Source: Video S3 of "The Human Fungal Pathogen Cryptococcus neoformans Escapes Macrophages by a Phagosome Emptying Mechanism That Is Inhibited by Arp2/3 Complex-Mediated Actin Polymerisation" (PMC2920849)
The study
The authors let macrophages take up antibody-coated cells of the fungal pathogen Cryptococcus neoformans, film the infected cells live, and ask how the host actin cytoskeleton behaves around the phagosomes (the membrane compartments holding the yeast) and whether it has any bearing on the fate of the yeast.

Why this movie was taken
It adds a three-dimensional view to the basic description of actin in infected, untreated cells. The cell is from the mouse RAW macrophage-like line, stably expressing actin-GFP (shown in grey, brighter where there is more actin). The yeast carries no fluorescent label, so it is not shown directly. There is one panel: a live confocal z-stack rebuilt as a volume and seen obliquely, with thin white lines marking the edges of the imaged box. Frames are 30 s apart; no clock or scale bar is visible in the frames supplied. Video S2 shows a single slice from the same stack beside transmitted light.

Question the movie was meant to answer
How is actin arranged in three dimensions in a macrophage containing Cryptococcus, and does that arrangement change over time?

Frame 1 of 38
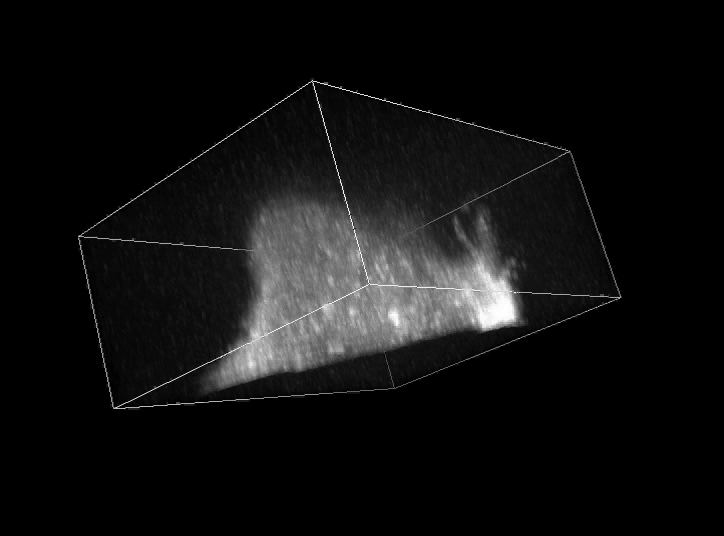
The macrophage is flattened onto the substrate and rises into a dome of cytoplasm that already holds one antibody-coated Cryptococcus. Transmitted light paired with a slice of this stack (Video S2) shows a single yeast in a round compartment between the nucleus and the cell's active end. Actin cycles between soluble monomers and filaments. In macrophages generally, Arp2/3-driven branching builds membrane ruffles and the cup that engulfs an opsonised particle, and the cup's actin normally disassembles once the phagosome has sealed. The experiment asks whether actin later reassembles around the enclosed yeast, and whether such a coat would cover the whole phagosome and persist or turn over. Actin-GFP reports both monomer and filament, so the diffuse signal through the cell body is probably largely monomer with fine meshwork, while the brighter sites suggest dense filaments.

At this moment the cell is polarised: actin is most concentrated at one end, low against the substrate, and thin processes rise from that mass, probably ruffles or filopodium-like folds of an active margin. The opposite end tapers into a dimmer, spread foot. Small actin puncta near the base could be adhesion structures such as podosomes, or actin on vesicles. No dense shell marks the phagosome. In the slice it is only a dark disc that excludes actin, and the dense marginal actin lies beyond it, so the phagosome looks uncoated, at least in that plane.

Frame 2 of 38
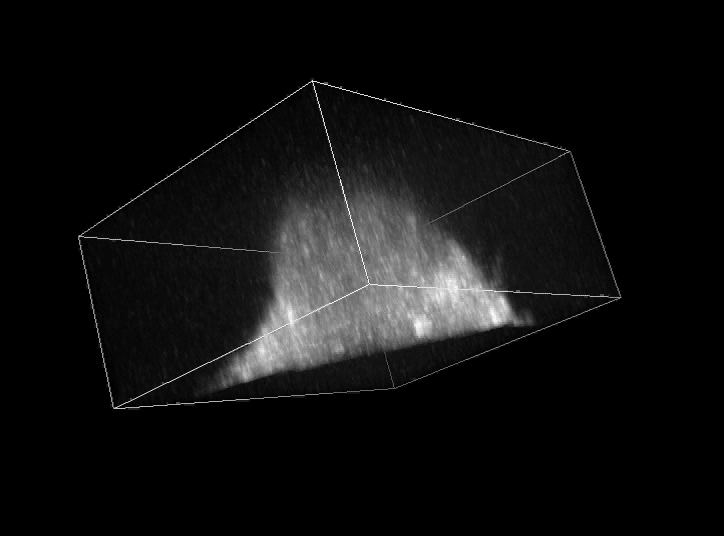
Within 30 s the macrophage has dismantled most of the dense actin at its active end. The compact mass low against the substrate has given way to smaller patches, and actin is now spread higher along that flank. The thin processes above it have mostly gone, leaving a faint remnant, while a low, thin extension reaches slightly beyond the margin. Such speed fits ruffle-type actin, in which cofilin-assisted severing and depolymerisation probably return subunits for assembly nearby; folding of the ruffles back onto the cell would look similar.

The dome has shifted toward this end and now fills space beneath where the processes stood, suggesting that cytoplasm moved as the cortex remodelled, perhaps with myosin contraction. In the opposite foot, actin has strengthened at the base, next to the cell body, while the outer part has dimmed. A basal punctum lies near the earlier one, but whether it moved or was replaced is unclear. No dense actin outlines the phagosome, which in the matching slice (Video S2) remains a dark disc beside the nucleus.

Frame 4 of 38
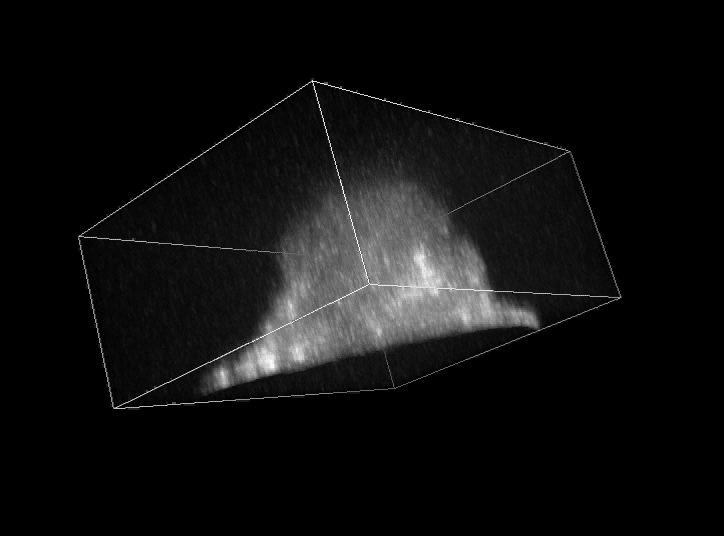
The macrophage is redistributing its dense actin again, now between interior, foot and margin. At the formerly dominant flank, broad patches have given way to an elongated streak reaching higher into the cell body. A slice of the same stack (Video S2) shows a dense actin spot at the cell's lamella-side edge, right beside the phagosome, while the phagosome's own rim is no denser than the cytoplasm. The streak is therefore more probably cortical actin next to the yeast than a phagosome coat, although the slice samples only one height.

The opposite foot has gained a row of discrete actin spots near the substrate, probably podosome-like adhesions or ruffle bases, suggesting that assembly is now stronger there. The prominent basal punctum has gone, with only a weaker spot nearby, so that structure lasted about a minute or less, or moved. Beyond the first flank, the short extension has thickened into a low lamella, consistent with Arp2/3-driven protrusion, while the dome above has rounded. Midway, a compact patch high in the cell appeared and vanished, perhaps brief assembly on a compartment or cortical fold, but one sighting cannot distinguish these.

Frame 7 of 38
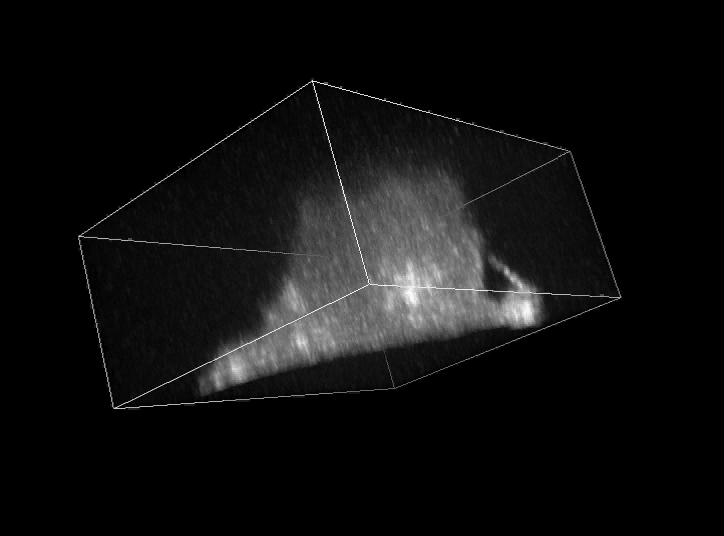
The macrophage has turned its low lamella into an actively ruffling edge. Actin first concentrated at the lamella's tip, with a faint process reaching up and outward. Within the next 30 s the tip became a dense block, and a sharper process now leans back over the cell body, leaving a gap between them. That fits Arp2/3-driven assembly at an edge that lifts and sweeps rearward, and makes ruffling a likelier source of the processes in the first frame, although this could be a new process rather than the same one swinging back.

Inside the cell, the elongated actin streak broadened into a bright patch, then shrank and dimmed, staying near the same place. It has outlasted the brief patch higher up. The phagosome lies in this part of the cell, but a slice of the same stack (Video S2) shows at most a faint rim on it, so the patch is either cortical or a local site on the phagosome above or below that slice. The foot's row of spots has rearranged into fewer patches. Frames 4 and 5 are the same time point repeated, so that pause is not evidence of stability.

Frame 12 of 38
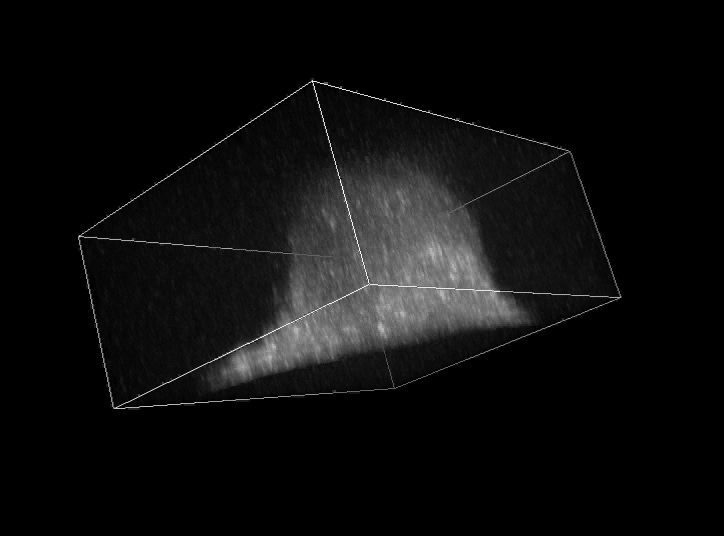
The macrophage has finished one ruffling cycle at its active edge and returned to a smoother, rounder shape. Actin at the lamella tip first grew denser as the leaning process shortened to a stub. Within another 30 s the block broke into small spots and the gap behind it filled, as expected if a ruffle collapses onto the cell or cytoplasm flows into the lamella. Actin then reassembled there briefly, slightly behind a thin margin, before fading to leave a dim, tapered edge. Renewed Arp2/3-driven branching followed by cofilin-assisted disassembly would fit this pulse.

The interior patch vanished within one frame of its last bright appearance, so it persisted only about a minute or two. A broader, mottled patch now lies higher along the same flank. The phagosome sits there, and a slice of the same stack from about this time (Video S2) shows a thin, faint actin rim on part of it, so the patch could be the first weak assembly on the phagosome, although the nearby cortex contributes too. Actin in the opposite foot flickered and is now weaker, while the upper part of the dome has broadened, perhaps as protrusions withdrew.

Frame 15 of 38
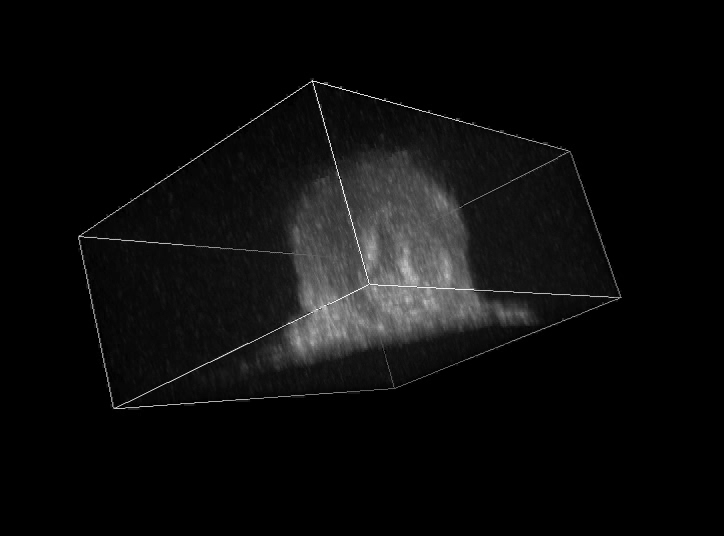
The macrophage is beginning to assemble an actin coat on the phagosome. The mottled flank patch persisted as a broad, diffuse band, then within 30 s gave way to three upright streaks separated by darker spaces, with a faint arch above them. A slice of the same stack (Video S2) shows what this pattern is: a thin actin rim forming around most of the single yeast-containing compartment, at first densest on its lamella-facing side. The streaks are then walls of one incomplete shell seen through the volume, stretched upright by poorer axial resolution. A nucleator such as Arp2/3 could build such a rim at this speed.

Meanwhile the cell has pulled in its opposite foot: the actin-rich tip drew back step by step, leaving a thin, dim remnant, and the dome's sides steepened. Small blebs bulge from the cell edge in the paired transmitted light, which makes adhesion loss with cortical contraction a probable cause. At the lamella, a dense spot at its base lasted only one frame, and the edge then became a thin shelf whose actin has since brightened slightly, suggesting renewed protrusion.

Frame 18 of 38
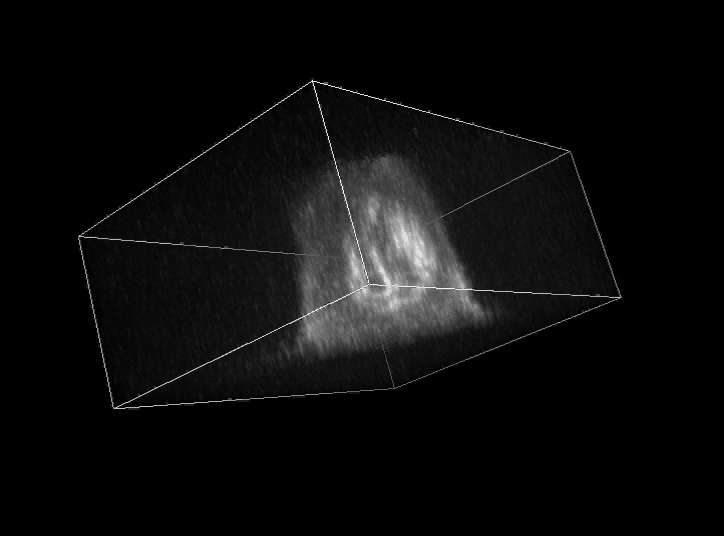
The macrophage has now surrounded the yeast's phagosome with dense actin. Within 30 s, the three faint streaks gave way to an intense cluster, with curved actin bordering dark hollows near the lamella-side flank. By the next frame that arrangement had shifted into lower patches and fainter streaks, and then into walls joined below by a curved base, with a broad, bright band toward the flank. A slice of the same stack (Video S2) shows one phagosome with an actin ring around about 85–99% of its outline throughout these frames, while the densest patches change position around it. So the coat persists as a nearly closed shell in that plane and its thickness fluctuates locally; the apparent break-up comes from bright patches moving over the shell. Rapid, probably Arp2/3-driven assembly matched by disassembly would do this.

Meanwhile the lamella, still extended one frame ago, has largely withdrawn, and the base of the opposite foot brightened only briefly. The cell may be shifting actin from its margin to its interior, but the coincidence does not prove it.

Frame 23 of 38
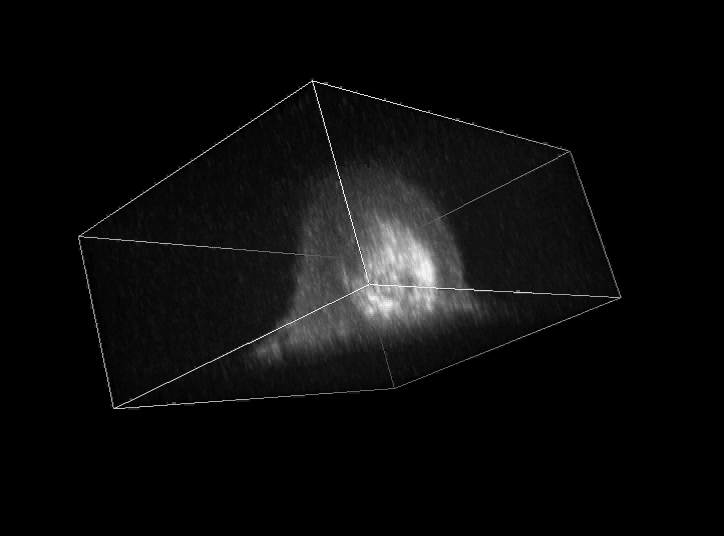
The macrophage keeps renewing the coat on its phagosome, but patch by patch. The walls first thinned, then within a minute assembled into a nearly continuous cup around darker hollows, open or faint toward the top. Thirty seconds later that cup had faded to a basal patch and a flank streak, and actin has now returned as the largest dense mass so far, strongest toward the lamella-side flank, with small dark gaps near its base. In a slice of the same stack (Video S2), the ring thins from about 80% to roughly half of the phagosome's outline over these two and a half minutes, while thick arcs and clumps build up on the rest, facing the nucleus and surrounding cytoplasm. Local pulses of nucleation, probably by Arp2/3, each followed by rapid disassembly, would explain both the changing cup and the uneven ring.

Meanwhile the opposite foot has spread again as a low, actin-spotted protrusion and the dome has rounded. Because margin and interior assembled actin together, a simple transfer of actin from edge to phagosome now looks less likely.

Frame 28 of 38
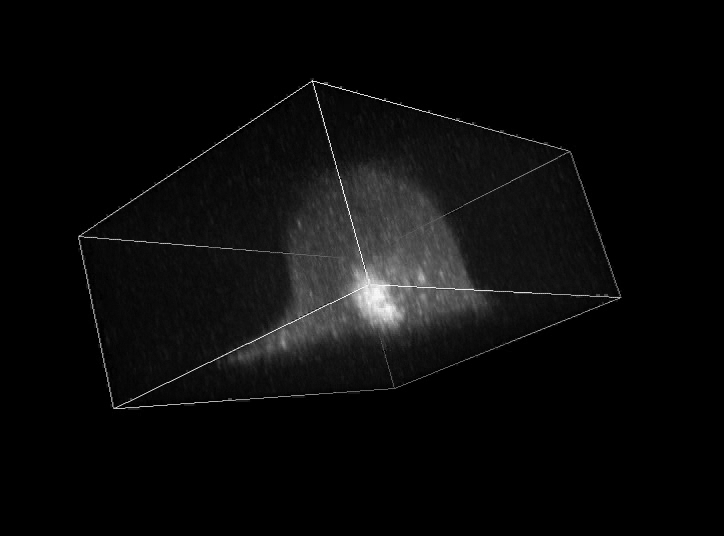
The macrophage keeps moving the dense actin from one side of its phagosome to another, so the coat is now a set of partial patches turning over on a lasting compartment. Within 30 s the flank-side mass gave way to a cup, strongest on its foot-facing side and base, around darker hollows. That curved wall held almost the same outline for over a minute while fading. Actin meanwhile strengthened on the lamella side as an upright streak with a compact spot below. In the last 30 s these also vanished, and a dense mass formed low in the cell, where the base of the cup had been.

A slice of the same stack (Video S2) shows one phagosome whose thickest arc lies first toward the nucleus, then appears toward the lamella about a minute later, and returns to the nuclear side a minute after that, as coverage falls toward half or less of the outline. Neighbouring phagosomes taking turns is therefore ruled out; nucleation, probably by Arp2/3, must switch between sites on one membrane. The new basal mass fits assembly on the underside of the phagosome, but it lies mostly outside that slice, so a cluster of ventral adhesions remains possible. The opposite foot lengthened as its actin brightened, then dimmed, so protrusion continued alongside the interior assembly.

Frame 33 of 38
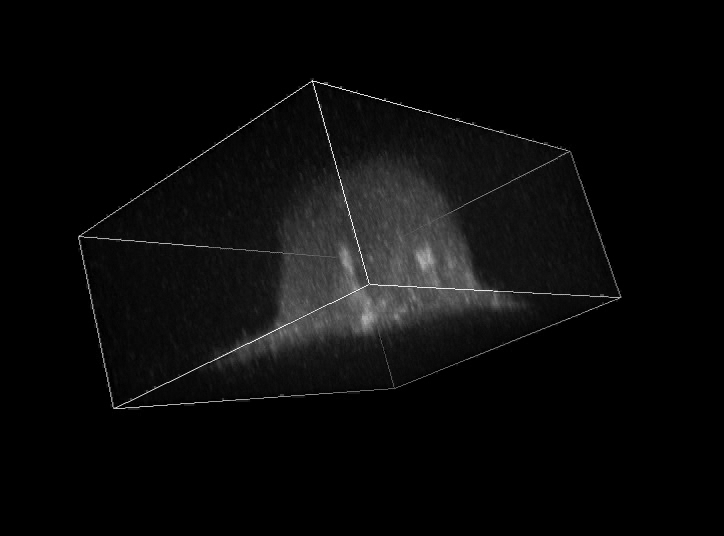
The macrophage is still firing brief actin bursts at the phagosome, now alternating sides and with little dense actin between them. The basal mass disappeared within 30 s, so a cluster of podosomes, which last several minutes or more in primary human macrophages (PMC5802837), now looks a less likely explanation. In its place a tall curved wall formed along the lamella-side flank, matched in a slice of the same stack (Video S2) by a dense crescent on the phagosome's lamella-facing edge, then broke up and faded. For about a minute only weak patches remained, spaced along both sides and the base of a darker interior; in the slice most of the rim is now no denser than cytoplasm, with one small patch left on the nuclear side. A compact, very intense block then assembled on the lamella side and was reduced within 30 s to a small patch, while the foot-facing streak and basal spot persisted.

This fits local nucleation, probably by Arp2/3, on a phagosome membrane that is losing its coat. The block is missing from the slice, so it lies at another height and could be a patch on the phagosome or a separate vesicle or fold. The bare compartment now looks about a fifth wider than under the full coat, though the yeast is unchanged, so the phagosome may have become roomier or shifted relative to the slice. The lamella has extended again as a thin shelf, and the foot's actin brightened, then dimmed.

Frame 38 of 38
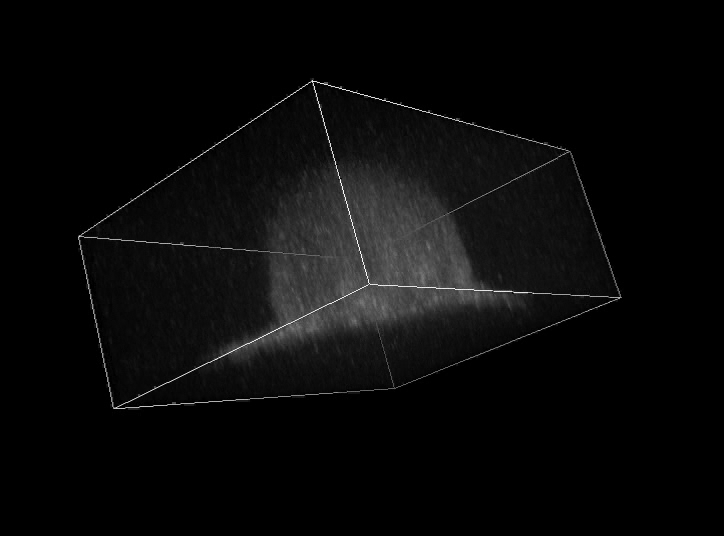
The macrophage has dismantled its phagosome coat, ending this series of pulses with mostly diffuse actin-GFP in the cell body. The foot-facing streak went within 30 s while the lamella-side patch condensed and brightened. A compact spot then lay lower on that side, either the same structure displaced or a new assembly, and was gone 30 s later. A broader streak fired once more on the foot-facing side, then vanished, leaving a weak basal patch that also faded. Bleaching may contribute to the overall dimming, but cannot by itself explain such local gains and losses.

The sequence fits brief local nucleation followed by rapid disassembly, probably on phagosome membrane, with shorter and smaller bursts toward the end. Loss of the coat is not loss of the yeast: a slice of the same stack with transmitted light (Video S2) still shows it in its phagosome beside the nucleus at the end, bordered by actin no denser than cytoplasm. The coat has therefore come and gone without expulsion in this time. The foot's actin brightened and then dimmed, while both low protrusions remained, so the cell stayed spread as interior assembly subsided.

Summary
The macrophage recycles actin between monomers and short-lived filament networks, probably through Arp2/3-driven branching and cofilin-assisted disassembly. Over about 18 min, the main site of dense assembly shifted from the margin to the single phagosome holding the yeast. At 0 min actin was concentrated at one margin beneath thin processes, and most of that mass was gone by 0.5 min. A lamella then extended there and ruffled at about 3 min, collapsing by 5.5 min. Interior patches before this were brief, and the phagosome carried no dense coat in the companion slice.

From about 7 min, as the opposite foot drew in and the dome steepened, actin formed streaks, then walls and cups around dark hollows. A single slice of the same stack (Video S2) shows these as a nearly closed ring on one phagosome for about two minutes (frames 16–18), thinning afterwards into patches that changed sides within 30–60 s. A dense basal mass appeared at 13.5 min and an intense block at about 15.5 min. By the end only diffuse actin remained in the cell body, both low protrusions were still spread, and the yeast was still inside.

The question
The movie, read with its companion slice, answers it. Actin changes over time: individual dense structures form and vanish within 30 s to about 2 min (compare frames 7, 16, 28 and 38), while the coat as a whole lasts about 8 min, from roughly frame 14 to frame 30. In three dimensions, actin forms basal patches, marginal ruffles and, around the phagosome, a shell of fluctuating thickness that later becomes incomplete walls and cups.

The volume alone would not prove this, because the yeast is unlabelled, projection superimposes layers, and poor axial resolution stretches the shell into tall walls. The slice with transmitted light places one yeast inside the ring. Some features, such as the basal mass and the intense block, lie outside that slice and remain unassigned. The coat was lost without expulsion here, but 18 min of one cell cannot say whether the coat affects the yeast's later fate.

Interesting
1. Dense arcs switched sides around one phagosome (frames 20–29). Neighbouring phagosomes are excluded, so one coat may fire locally and leave a refractory patch behind. Confidence is good for the switching, low for the mechanism. Image faster, and map Arp2/3, cofilin and phosphoinositides on the membrane.

2. The coat began after the early ruffling subsided, suggesting competition for actin or nucleators. Confidence is low: margin and interior later assembled together, near frame 23. Correlate the two signals across many cells, and trigger ruffling locally with photoactivatable Rac.

3. The foot withdrew, the dome steepened and small blebs appeared as the coat formed (frames 12–19), then the foot spread again. Contraction might promote assembly on the phagosome, perhaps by pressing on the yeast. Confidence is good for the shape change, low for causation. Image myosin II and an adhesion marker, then inhibit myosin and count pulses.

4. After the coat faded, the actin-free compartment looked about a fifth wider in the slice, while the yeast's outline stayed the same. The coat might confine the phagosome, or the phagosome might have moved relative to the slice. Confidence is low. Label the membrane and measure volume before, during and after a coat.

